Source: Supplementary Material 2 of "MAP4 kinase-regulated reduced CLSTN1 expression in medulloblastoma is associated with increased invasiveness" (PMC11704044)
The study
The authors examine the expression, location and function of calsyntenin-1 (CLSTN1), a neuronal membrane protein that binds a kinesin adaptor, in medulloblastoma, a childhood brain tumour, and test whether MAP4 kinases regulate it.

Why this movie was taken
It is part of the description of how CLSTN1 behaves in living tumour cells. Human UW228 cells (SHH medulloblastoma line) stably overexpress CLSTN1 fused to mNeonGreen; the single grey channel is this fusion protein, brighter where there is more of it. Leica SP8 confocal, 63x objective, 488 nm laser, one frame every 30 s. The printed clock runs from 0 to 630 s over 22 frames. Scale bar 5 µm. The methods mention a DMSO solvent control and a MAP4 kinase inhibitor; which, if either, applies here is not stated.

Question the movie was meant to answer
Where is CLSTN1-mNeonGreen in the living cell, and does its distribution change over about 10 min?

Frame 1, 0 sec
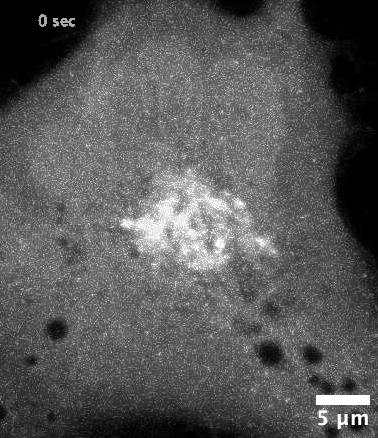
CLSTN1 is a single-pass membrane protein that enters the secretory pathway at the ER and passes through the Golgi. In neurons, its cytoplasmic tail binds kinesin light chain, coupling carriers loaded at the Golgi to kinesin-1 for transport toward the periphery (PMC6896704). Proteases can also cut it, releasing its ectodomain and then a soluble tail fragment. The movie asks whether this UW228 tumour cell holds CLSTN1-mNeonGreen in a stable store or visibly redistributes it within ten minutes.

At the start, the cell concentrates the fusion protein in one central cluster about 15 by 10 µm, made of patches, curved ribbons and a few bright knots around dimmer gaps. This resembles a juxtanuclear Golgi/trans-Golgi and endosome complex, though no organelle marker confirms it. The smooth, faintly brighter area beside it is probably the nucleus. Lower, diffuse signal fills the rest of the cell, which could be ER, overexpressed protein, or cleaved, soluble tag. The round bodies that exclude the protein, up to about 2 µm wide, are probably macropinosomes: companion movies of this same cell (Supplementary Materials 1 and 4) show its two ruffled ends packed with such bodies and enriched in CLSTN1. Other vacuoles or lipid droplets remain possible without a fluid or lipid dye. The margins inside this view show no obvious enrichment, so here most concentrated CLSTN1 sits inside the cell. Small peripheral specks could be carriers, but detector noise makes single ones uncertain, and one frame cannot show transport.

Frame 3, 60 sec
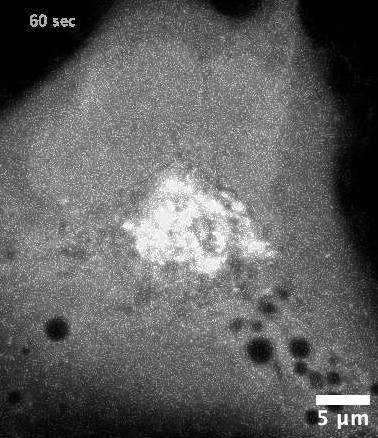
The cell keeps its main CLSTN1 store beside the nucleus. The cluster holds its place and roughly 15 µm extent, including its side projections, while its internal pattern of knots and gaps changes. Its strong brightening by 60 s, after little change at 30 s, is probably not rapid delivery of CLSTN1: the protein-free bodies sharpen, more of them appear and the cell outline narrows at the same time, so the optical plane has likely shifted. The nucleus now shows a notched outline, with the cluster nestled against it. This supports the Golgi/trans-Golgi and endosome reading without proving it.

The protein-free bodies on one side of the cell do seem to move. Two large ones shift together by about 1 µm over the minute, while another across the cell stays put. That is far slower than typical kinesin runs (about 1 µm/s) and suggests local cytoplasmic or cytoskeletal drift. No CLSTN1 carrier can be followed outward; at 30 s intervals, fast runs could be missed.

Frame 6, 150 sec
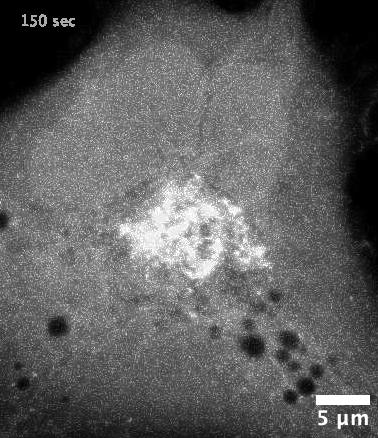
The cell keeps its CLSTN1 store beside the nucleus while protein-free bodies crowd slowly inward. On the crowded flank the outermost travel about 3 µm in 90 s, whereas the large ones and those closest to the store move only about 0.7 to 1.3 µm. This graded, steady approach is directed, at up to about 0.03 µm/s. The opposite flank contributes too: a small body nearer the outer margin advances about 1.5 µm and a large one comes into view at the cell's side, although another large body there remains nearly still. Bodies arriving from both ends fit macropinosomes moving in from the margins, as macropinosomes are known to do in other cells (PMC4179697). Retrograde actin flow, cytoskeletal contraction or intermittent dynein pulling could carry them.

The store has a more open, ribbon-like pattern and looks slightly dimmer, but keeps its span, so remodelling, focus or bleaching fits better than net export. Two specks below it at 150 s may be carriers or store fragments, but neither can be tracked. A dim groove now separates two nuclear lobes, probably an envelope fold entering the plane.

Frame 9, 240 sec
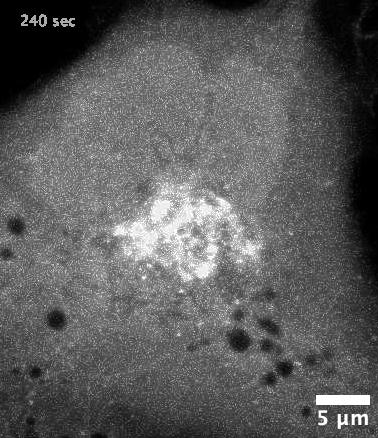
The cell keeps drawing protein-free bodies toward its centre from both flanks. On the crowded flank the outer ones advance about 2.5 µm in 90 s and the largest about 1.5 µm, while bodies on the opposite flank travel 1 to 1.5 µm the other way; opposing motion rules out simple stage drift. Others appear near the margin opposite the nucleus. Actin retrograde flow or dynein could drive this convergence, but one small body slips sideways and slightly away, and the large one on the opposite flank barely moves, so transport is not uniform. One body becomes oblong, either a pliable macropinosome deforming or two bodies overlapping.

The CLSTN1 store shifts by less than 0.5 µm and keeps its span while its ribbons resolve into more separate knots. Several distinct specks lie just beyond it by 240 s, probably carriers, though none can be followed leaving it. The nuclear groove fades, so focus may contribute to both changes.

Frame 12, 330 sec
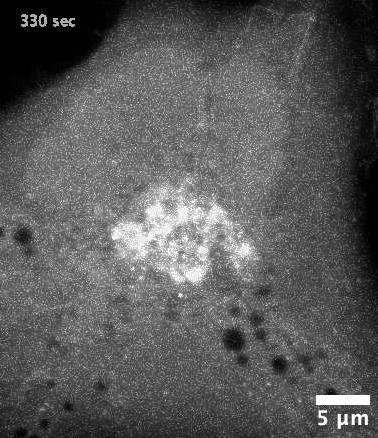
The cell keeps drawing protein-free bodies inward, but individually, as expected if motors or local cytoskeletal pulling act on top of any shared flow. On the crowded flank, one small body travels about 3 µm, mostly in the first minute, and passes a larger neighbour that moves only about 0.6 µm. Others advance from the margin opposite the nucleus, and the oblong body rounds up. On the opposite flank the nearly stationary large body shrinks and fades after 270 s, as does a neighbour, so both probably left the focal plane rather than collapsed.

The CLSTN1 store keeps its span and creeps about 0.5 µm while its knots rearrange. One speck just below it can now be followed, staying within roughly 0.7 µm for 90 s: probably a tethered carrier or endosome, not one in transit. A thin, nearly straight line of CLSTN1 about 6 to 8 µm long sharpens beside the nucleus. It could be a plasma-membrane fold or a tubular carrier drawn out along a microtubule; nothing here separates the two. The nuclear groove returns with a faint bright line, consistent with CLSTN1 in ER or envelope membrane seen edge-on.

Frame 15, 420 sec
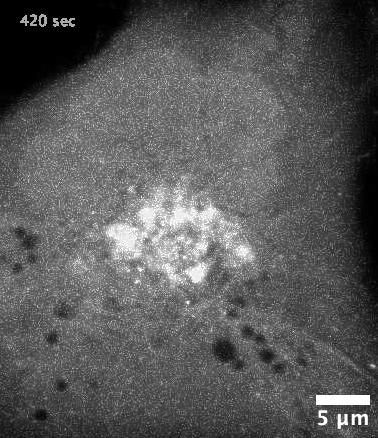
The cell keeps gathering protein-free bodies from its margins, and some now move faster. One on the crowded flank barely advances for 30 s, then travels about 5 µm in the next minute (roughly 0.08 µm/s), closing up behind its neighbours in a loose file. The file could follow a shared cytoskeletal track. From the margin opposite the nucleus three bodies move inward 2 to 4 µm, and more enter from the opposite flank. A large body reappears there at 360 s within about 0.6 µm of where one had faded, so that one had probably only slipped out of focus. The largest body instead slides about 1.4 µm sideways and slightly away from the CLSTN1 store, so not every body converges. Such uneven, stop-and-go motion fits motor pulling better than uniform actin flow.

The CLSTN1 store keeps its span while its interior dims around compact outer knots, from remodelling or focus. The tracked speck below it stays close but steps about 1 µm outward in the last 30 s; one step does not show export. The thin CLSTN1 line beside the nucleus fades. At 420 s a longer, gently curved one appears along the crowded flank, running toward that end of the cell with a bright speck beside its outer part. This could be a tubular carrier on a microtubule or a membrane fold crossing the plane, and the speck has no traceable origin.

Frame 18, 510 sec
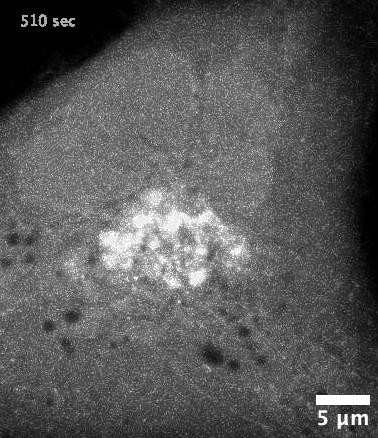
The inward traffic of protein-free bodies slows, most clearly on the crowded flank. The file there only jostles for 60 s before several members fade, and the largest body slides another 1 µm sideways within 30 s, then stops. Opposite, one body backs up about 1 µm and then moves forward again, ending roughly 1 µm ahead of its start, while a small group spreads rather than converging. A pair appears between the margin and the store at 510 s; a faint body still lies where the nearest candidate had been, so these probably entered focus rather than ran in. Such pauses and reversals would fit intermittent motor attachment, perhaps opposing motors, better than steady actin flow.

The curved CLSTN1 line along the crowded flank shows only its outer part by 450 s and is then lost from view. In a companion movie of this cell (Supplementary Material 4) its outer end shifts about 6 µm outward in those 30 s and a bright speck lies about 7 µm farther out, which hints at outward traffic (about 0.2 µm/s), though two frames cannot prove that line and speck are the same. The store keeps its span as its interior resolves into knots around dim gaps and a knot appears on its nuclear side. The nuclear groove returns simultaneously, so focus probably contributes. The tracked speck drifts about 0.8 µm along the store's lower edge, roughly with the store's flanks and nucleus, so it does not leave.

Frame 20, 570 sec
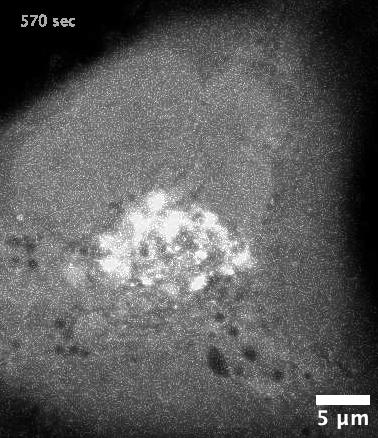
The cell still holds its CLSTN1 store beside the nucleus but shows it in a more open form. Knots along the flank farthest from the crowded side stand out by 540 s, and rounded, dim gaps about 1 µm wide, some partly rimmed by CLSTN1, remain at 570 s. These could be lumens of swollen Golgi or endosomal compartments, or protein-free bodies lodged among them. The cell's outline narrows at the same time, much as it did at 60 s, so a focal shift probably explains most of the brightening rather than new delivery.

Protein-free bodies reshuffle without net convergence. The largest meets a smaller neighbour at 540 s, then lies elongated; deformation, overlap or fusion could explain this, though a faint body still sits nearby. Others form a loose file pointing toward the store, compatible with a shared track. The tracked speck ends within about 0.6 µm of its start, although its identity at 540 s is uncertain, so export is still not shown.

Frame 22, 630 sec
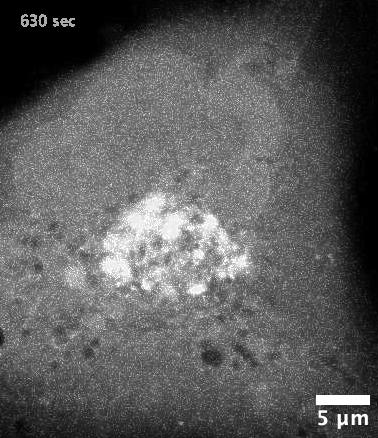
The cell ends the ten minutes with its CLSTN1 store still beside the nucleus, about 14 µm across, so the protein is rearranged locally without visible net dispersal. One bright knot on the lower rim turns and shifts about 0.6 µm outward but stays with the store. Another looks like a CLSTN1-rimmed ring only at 600 s, hinting at a membrane-bound compartment, though noise or focus could also produce that. The tracked speck is lost by 630 s, while new specks near the far margin have no traceable origin, so export remains undemonstrated.

Inward movement of protein-free bodies partly resumes. Two on the crowded flank close up end to end as the outer one advances about 1.6 µm in 30 s, and a lower row moves roughly 1 µm inward by 600 s, compatible with intermittent motor pulling. The largest body rounds up with small neighbours still distinct, making overlap or reversible deformation likelier than the fusion I considered.

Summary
CLSTN1 enters the secretory pathway, and in neurons its tail links carriers from the Golgi to kinesin-1 (PMC6896704). Here the tumour cell concentrates CLSTN1-mNeonGreen in one store beside the nucleus, probably Golgi/trans-Golgi and endosomes, above a dimmer diffuse pool. The store persists for 630 s at about 14–15 µm across. Its patchy, ribbon-like interior at 0–150 s looks more knotted by 330 s, with coarse knots around dim gaps at 510–630 s. The store creeps steadily, about 2–3 µm in all. The nucleus moves the same way by about 1.3–1.9 µm after 60 s, so most of this is probably cell-body movement rather than dispersal.

Protein-free bodies gather inward to about 420 s, slow by 510 s and partly resume by 630 s. Companion movies of the same cell (Supplementary Materials 1 and 4) show both ends ruffling, rich in CLSTN1 and packed with such bodies, which makes macropinosomes the best reading. Their uneven motion suggests intermittent motor pulling, possibly with cytoskeletal flow. The margin beyond the nucleus loses visible projections late, by retraction or leaving focus. Focus shifts near 60 and 540 s, and slow dimming between them, limit brightness comparisons.

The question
The movie answers partly. Location is clear at the level of the cell: the 0, 150, 330, 510 and 630 s frames all show CLSTN1 concentrated beside the nucleus, with weaker diffuse signal and occasional thin lines (330, 420 s). This view leaves out the ruffled ends, where the companion movies show a second, surface enrichment. Without a marker, the organelle remains inferred. The overall distribution stays much the same over ten minutes; the store's interior visibly changes (150 versus 630 s), but focus probably contributes. Export is not demonstrated: the speck below the store at 330 s lingered nearby before being lost. The curved line and bright speck at 420 s are the best candidate for outward traffic, but 30 s intervals are too coarse to follow them securely. Since the treatment is unstated, the movie says nothing about MAP4 kinase control.

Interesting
First, the nuclear region is about as bright as the nearby cytoplasm: slightly brighter at 0–30 s, slightly dimmer than the cytoplasm beside the store by 540–630 s, and always brighter than the thin cytoplasm on the nuclear side of the crowded flank. An intact membrane protein should not fill the nucleus, so a cleaved, soluble tagged fragment may enter it. Confidence is low to moderate, because out-of-focus light or autofluorescence could contribute. Untransfected controls, fragment blots and γ-secretase inhibition would test this.

Second, the store coarsens from ribbons to knots, and a faint satellite patch lies beside it at 510 and 630 s. This could mean Golgi or endosome swelling or fragmentation, perhaps from overexpression or light stress, or arriving macropinosomes lodged among its membranes. Confidence is moderate for the pattern, low for the cause. Z-stacks with Golgi and endosome markers, at lower light dose, would help.

Third, protein-free bodies move inward in stops and starts, with reversals. In Supplementary Material 4 one body waits about 90 s and then apparently steps about 6 µm inward within 30 s before joining the file seen here. Confidence is high for the uneven motion, moderate for macropinosomes, low for the mechanism. Dextran uptake and lipid dyes would identify them; dynein inhibition, nocodazole and actin or myosin inhibitors would separate motor pulling from flow.

